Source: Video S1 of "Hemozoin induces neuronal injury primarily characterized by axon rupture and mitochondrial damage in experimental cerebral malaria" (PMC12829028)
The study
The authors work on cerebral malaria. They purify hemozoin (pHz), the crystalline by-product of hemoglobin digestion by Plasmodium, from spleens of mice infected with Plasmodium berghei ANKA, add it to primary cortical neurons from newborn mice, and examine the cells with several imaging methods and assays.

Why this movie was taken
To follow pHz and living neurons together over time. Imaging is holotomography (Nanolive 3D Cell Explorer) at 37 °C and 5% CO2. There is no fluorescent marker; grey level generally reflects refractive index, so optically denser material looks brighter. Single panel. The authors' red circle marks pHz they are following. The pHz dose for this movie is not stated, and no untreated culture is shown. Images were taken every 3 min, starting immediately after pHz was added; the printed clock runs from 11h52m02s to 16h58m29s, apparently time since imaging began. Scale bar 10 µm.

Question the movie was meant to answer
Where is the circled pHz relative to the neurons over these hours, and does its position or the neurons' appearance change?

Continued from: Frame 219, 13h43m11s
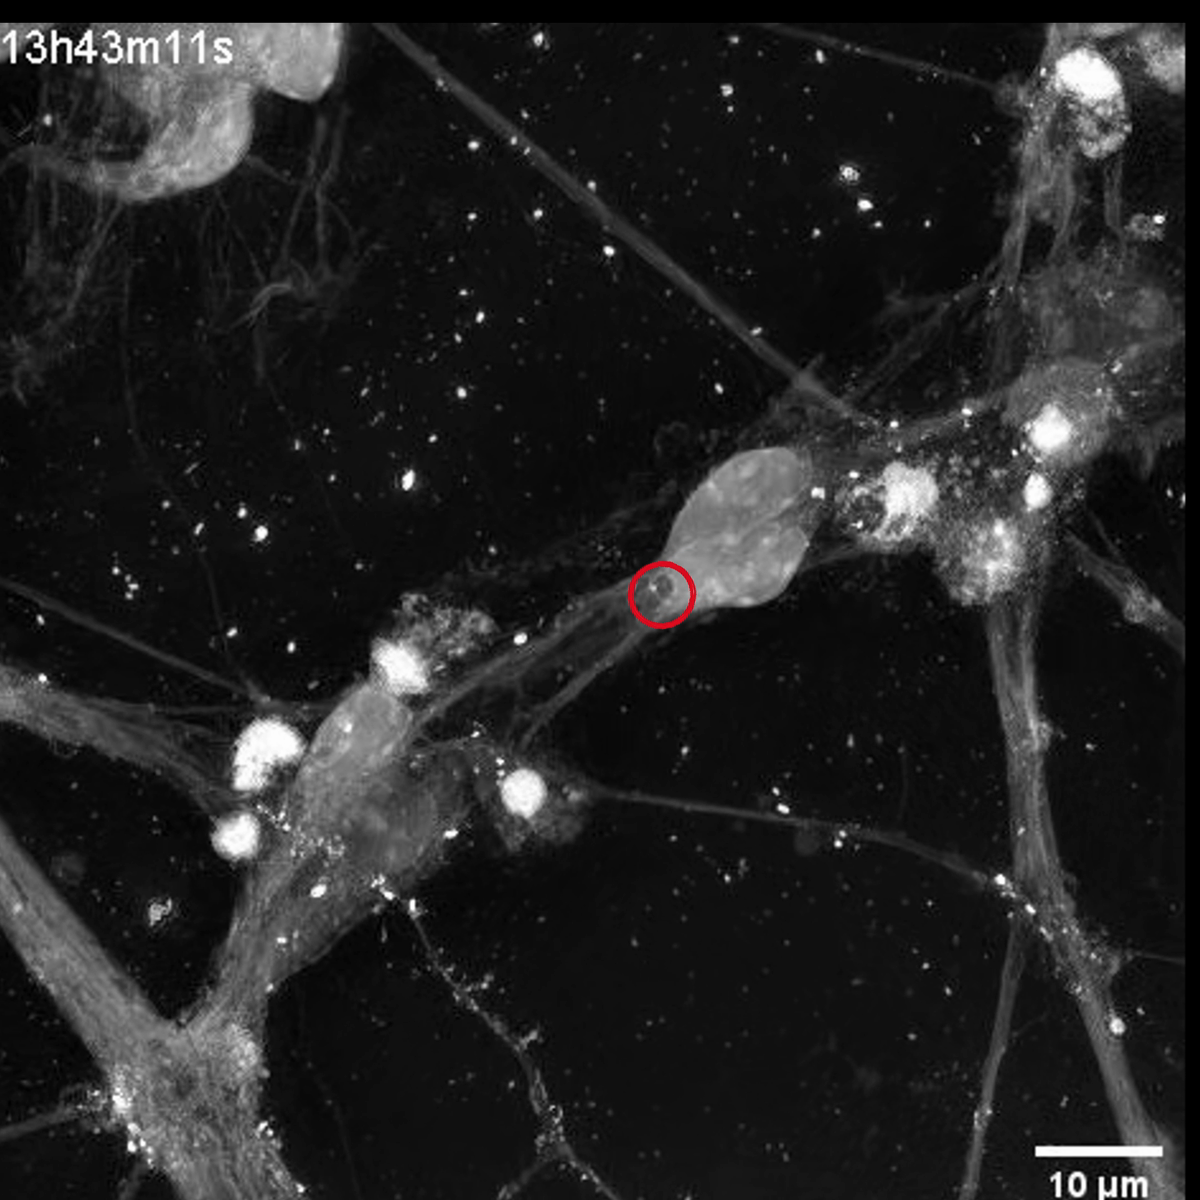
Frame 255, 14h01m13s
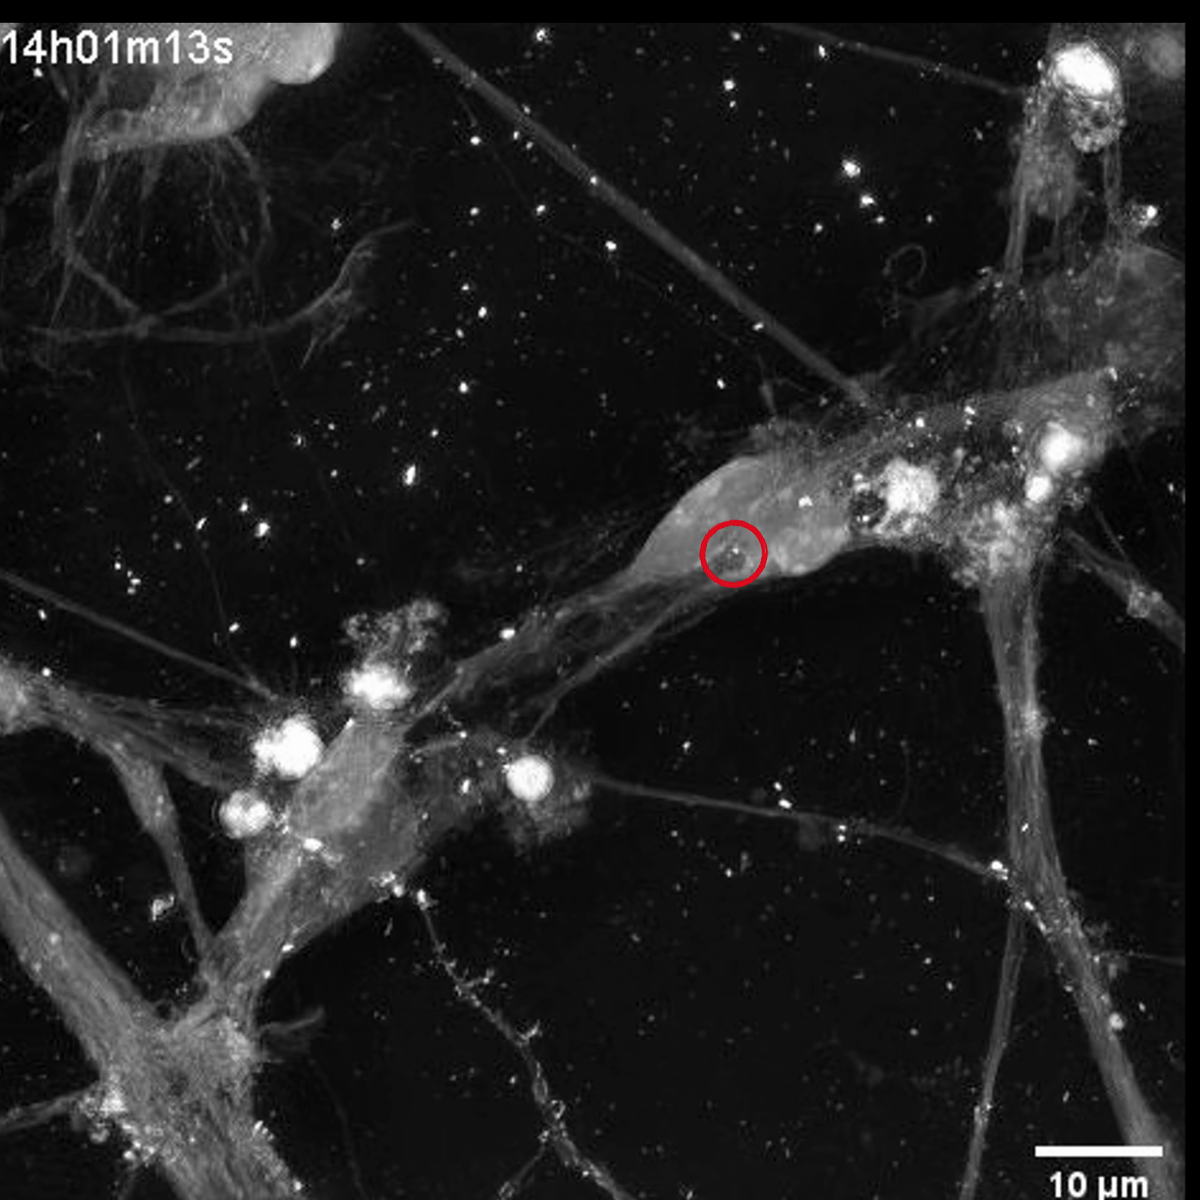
The circled pHz is now moving back along the bundle toward the granular cluster, by about 7 µm, half of it after 13h55m. Its host soma, still recognisable as the denser and more speckled of the central pair, withdraws the same way along one flank while its smoother neighbour lengthens about 3 µm past it on the other, so the two begin to pass each other again. Their outlines overlap, so this rests on texture and continuity rather than a clean border. The particle keeps to the host's same end, which led before and now trails, and the speck stays with its less dense zone. This supports a vacuole or firm attachment, but projection still cannot tell uptake from a surface particle.

Neurites remain dynamic. From 13h46m a slender process crosses the gap between the left and lower bundles, reaching the lower one by about 13h52m. It then thickens, and a spindle-shaped swelling forms along it, possibly a soma or cytoplasm following a leading process, although a neurite unzipping from its bundle could look similar at first. The upper cluster sends out a looping process ending in a branched, growth-cone-like tip, while its edge retracts. Such outgrowth argues against general collapse near the pHz.

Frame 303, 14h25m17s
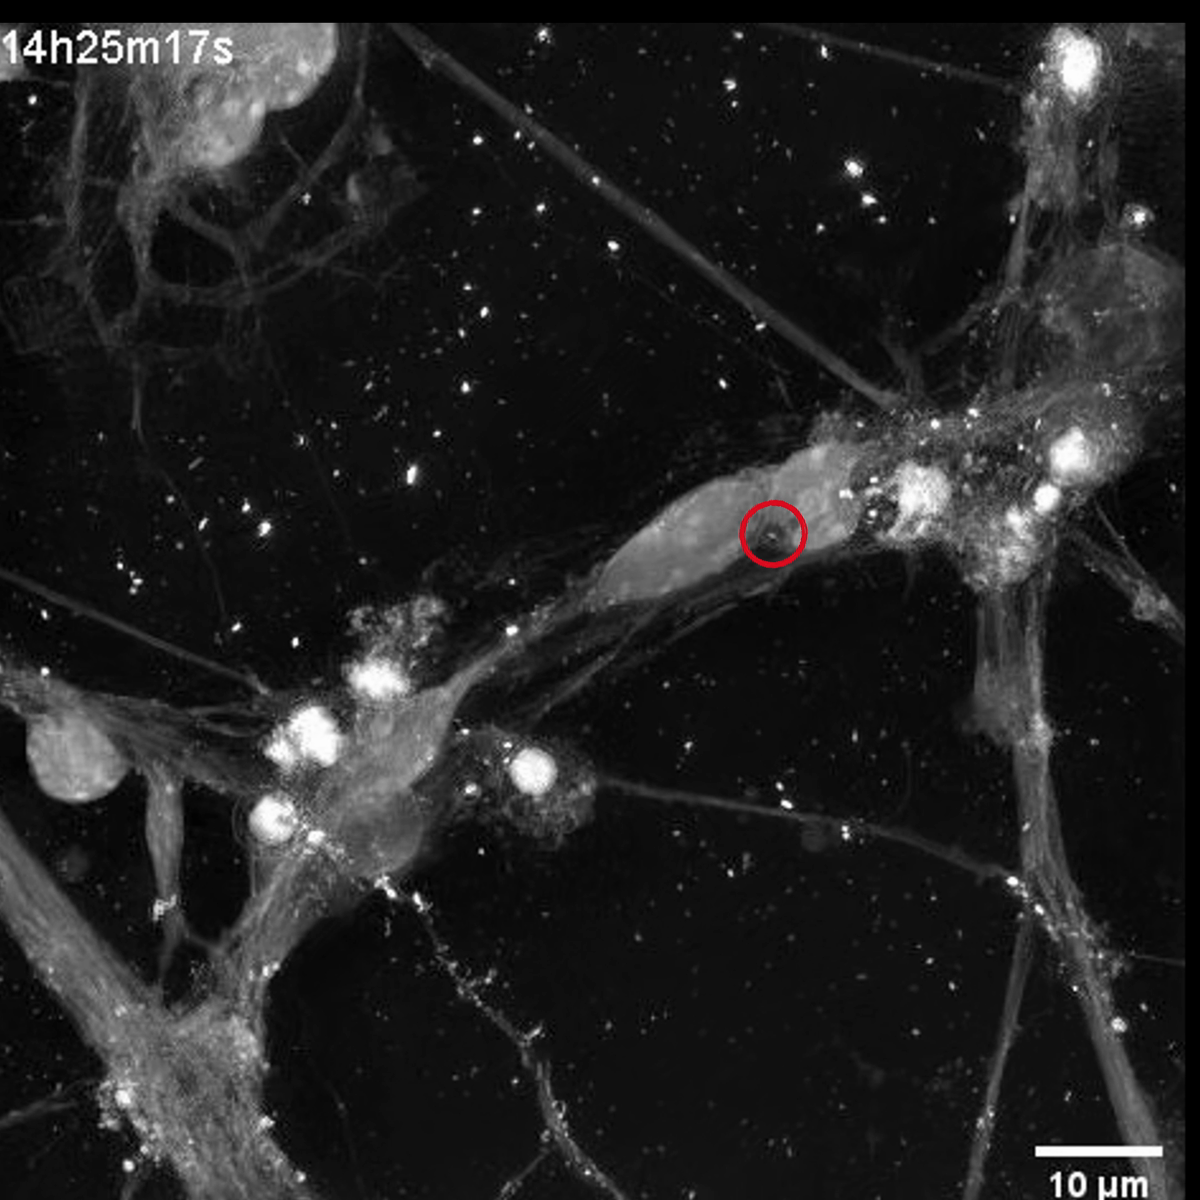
The pHz keeps drifting back toward the granular cluster, but slowly, about 3–4 µm in 24 minutes, while the neighbouring soma lengthens by a similar amount the opposite way. The cleft between the two central somata is visible again, and the particle lies near it, still with its less dense zone. This fits association with the soma nearer the cluster, though it could lie between the cells. That opposing movement argues against it being fixed to the lengthening soma; uptake remains unproven.

The lower neuron's soma advances 5–6 µm toward the central pair, drawing its leading end into a clean taper, as in nucleokinesis. A rounded soma glides into view along the left bundle and bulges from its side, smooth rather than blebbed.

The crossing process keeps its spindle-shaped swelling, then shifts its lower foothold and forks after 14h19m. A branching leading process now fits better than simple unzipping. The upper cluster withdraws its loop and puts out new branches, so remodelling continues.

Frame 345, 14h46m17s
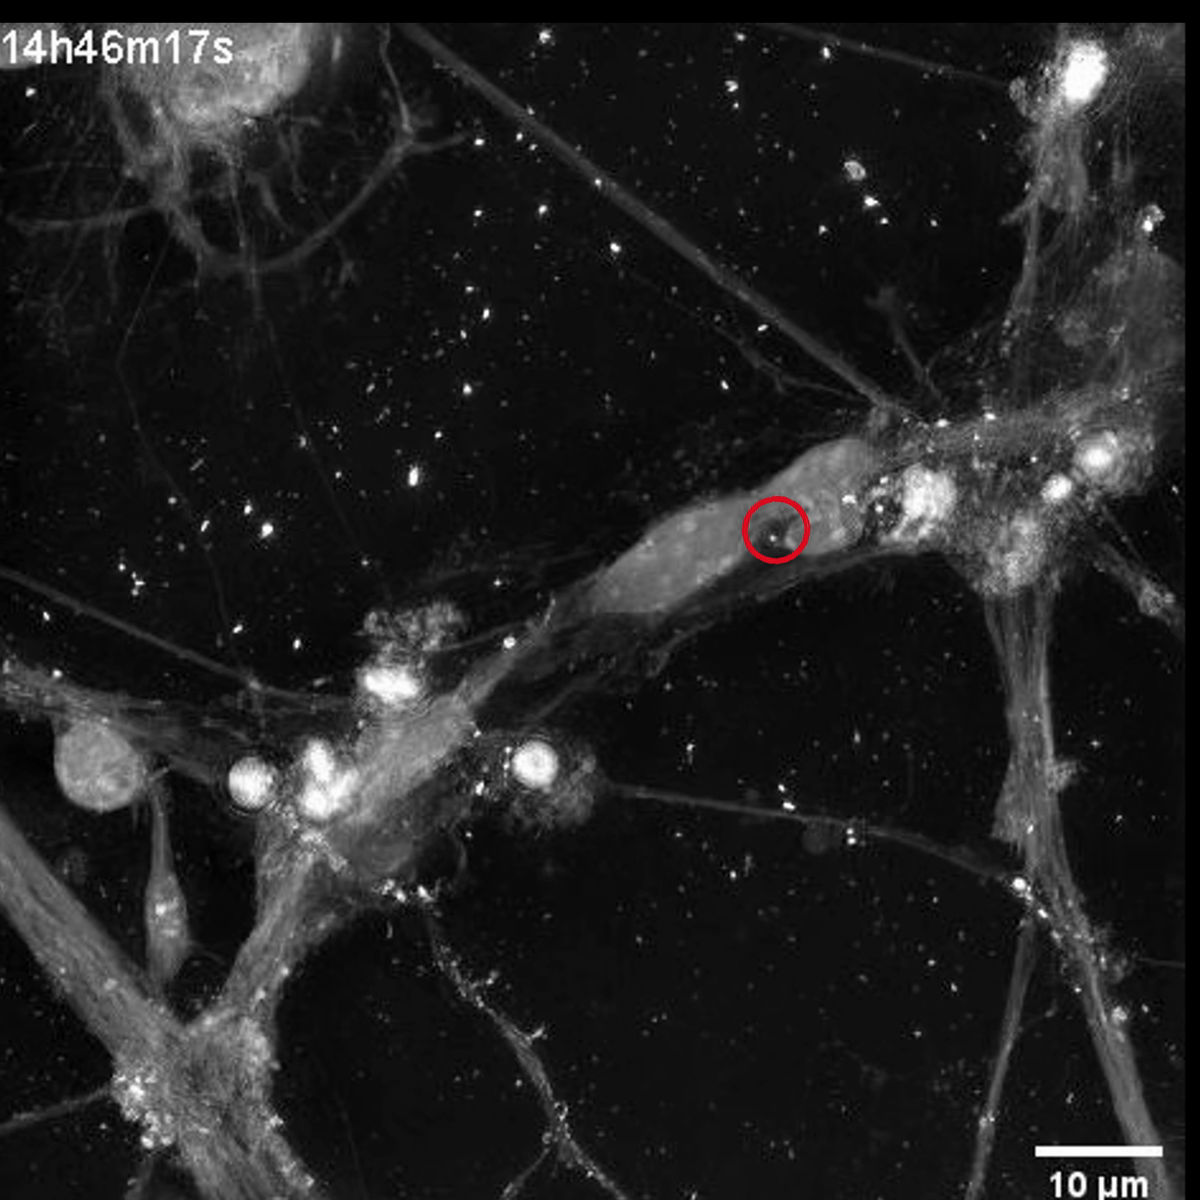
The spindle-shaped swelling on the crossing process slides about 7 µm toward the lower bundle, more than half of that after 14h37m, leaving a thin trailing process. A patch of dense specks stays put as the swelling passes it, so cytoplasm, and perhaps a nucleus, is moving past fixed material rather than the whole process shifting. Nucleokinesis would look like this, but no nucleus can be picked out, and the process still begins beside the rounded soma on the left bundle.

The circled pHz wanders back and forth by about 2 µm with almost no net displacement, so its backward drift has stalled. It keeps its less dense zone near the notch between the two smooth central somata. Confined jitter suits a particle in a vacuole, attached to a membrane or trapped between cells.

The lower neuron's soma advances 4–5 µm toward the central pair by 14h43m, then slips back about 3 µm in the last three minutes as its taper broadens. Two dense bodies beside it slide past each other by 3–4 µm, mostly after 14h40m, probably carried passively. The upper cluster retracts its edge while extending a branched process, so cytoskeletal remodelling continues.

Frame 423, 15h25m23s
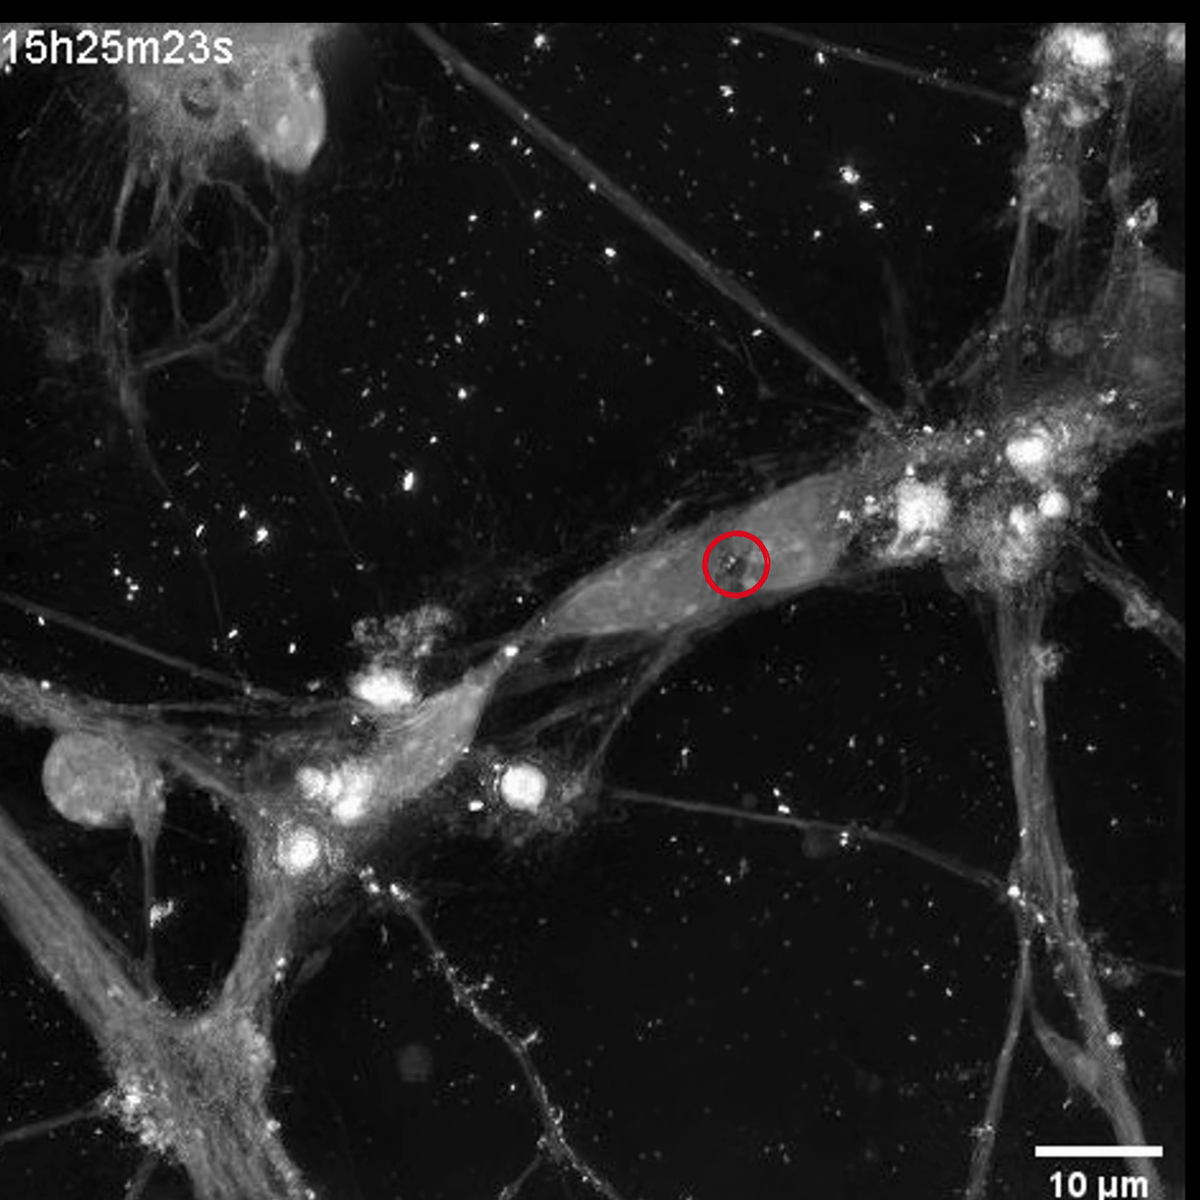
Both small migrating bodies reverse, and the pHz moves with the central somata. The particle first edges about 3 µm toward the granular cluster, then travels about 6 µm the other way after 15h16m, as the soma nearest the cluster slides over its neighbour and their notch closes. This shared movement favours association with that soma, inside or on it. The less dense zone persists; round zones without circled pHz are plain in the upper cluster from about 14h55m, as they were earlier, so such zones need not contain crystal.

The swelling on the crossing process returns about 9 µm to the left bundle, mostly after 15h10m, leaving a thin strand past the stationary specks; its earlier movement was therefore oscillatory, not committed. The lower neuron also backs away by about 15h04m, then advances and tapers again.

A triangular swelling with a spiky fringe descends the vertical bundle and the slender neurite below it by roughly 20 µm, probably a growth cone or a zippering neurite junction. The upper cluster touches the diagonal neurite between about 14h52m and 14h58m, lets go, and later puts out a smooth, rounded soma. Motility continues, with no new blebbing in the central somata.

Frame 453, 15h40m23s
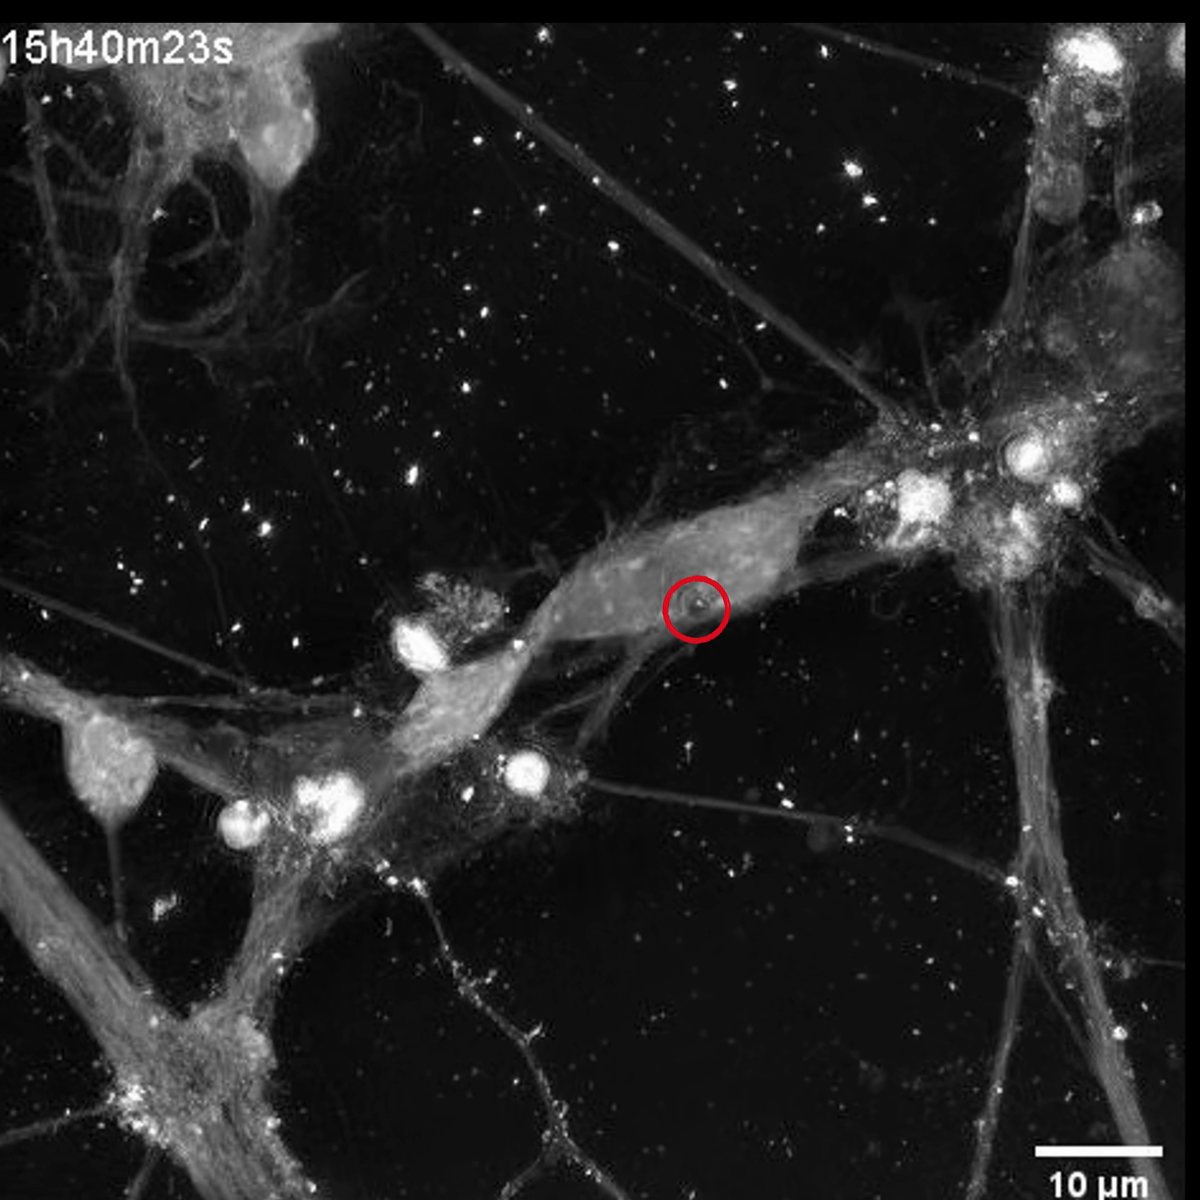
The neuron nearest the granular cluster withdraws its soma about 4 µm from that cluster, leaving a tapered process behind, and the pHz goes about 5 µm the same way, nearly half of it after 15h37m. A cleft separates the two central somata at about 15h31m, then closes as they overlap. The particle also shifts about 2 µm sideways, ending at the soma's flank as a dense speck inside a small round zone. A crystal in a mobile vacuole would fit, but its marginal position suits surface attachment equally well.

The lower neuron's soma rounds, then glides 3–4 µm until its taper meets the central pair. The dense body with a granular patch at its leading flank moves along by about 3.5 µm after 15h31m, probably pulled by the same process, whereas the dead core nearer the central pair hardly moves and the denser bodies behind rearrange.

The rounded soma on the left bundle becomes pear-shaped and tapers into the crossing process. My earlier separate migrating cell was therefore probably this neuron's leading-process swelling, with its nucleus behind; migrating cortical neurons typically form such a dilation ahead of the nucleus (PMC5532600). The central somata remain smooth, without blebbing.

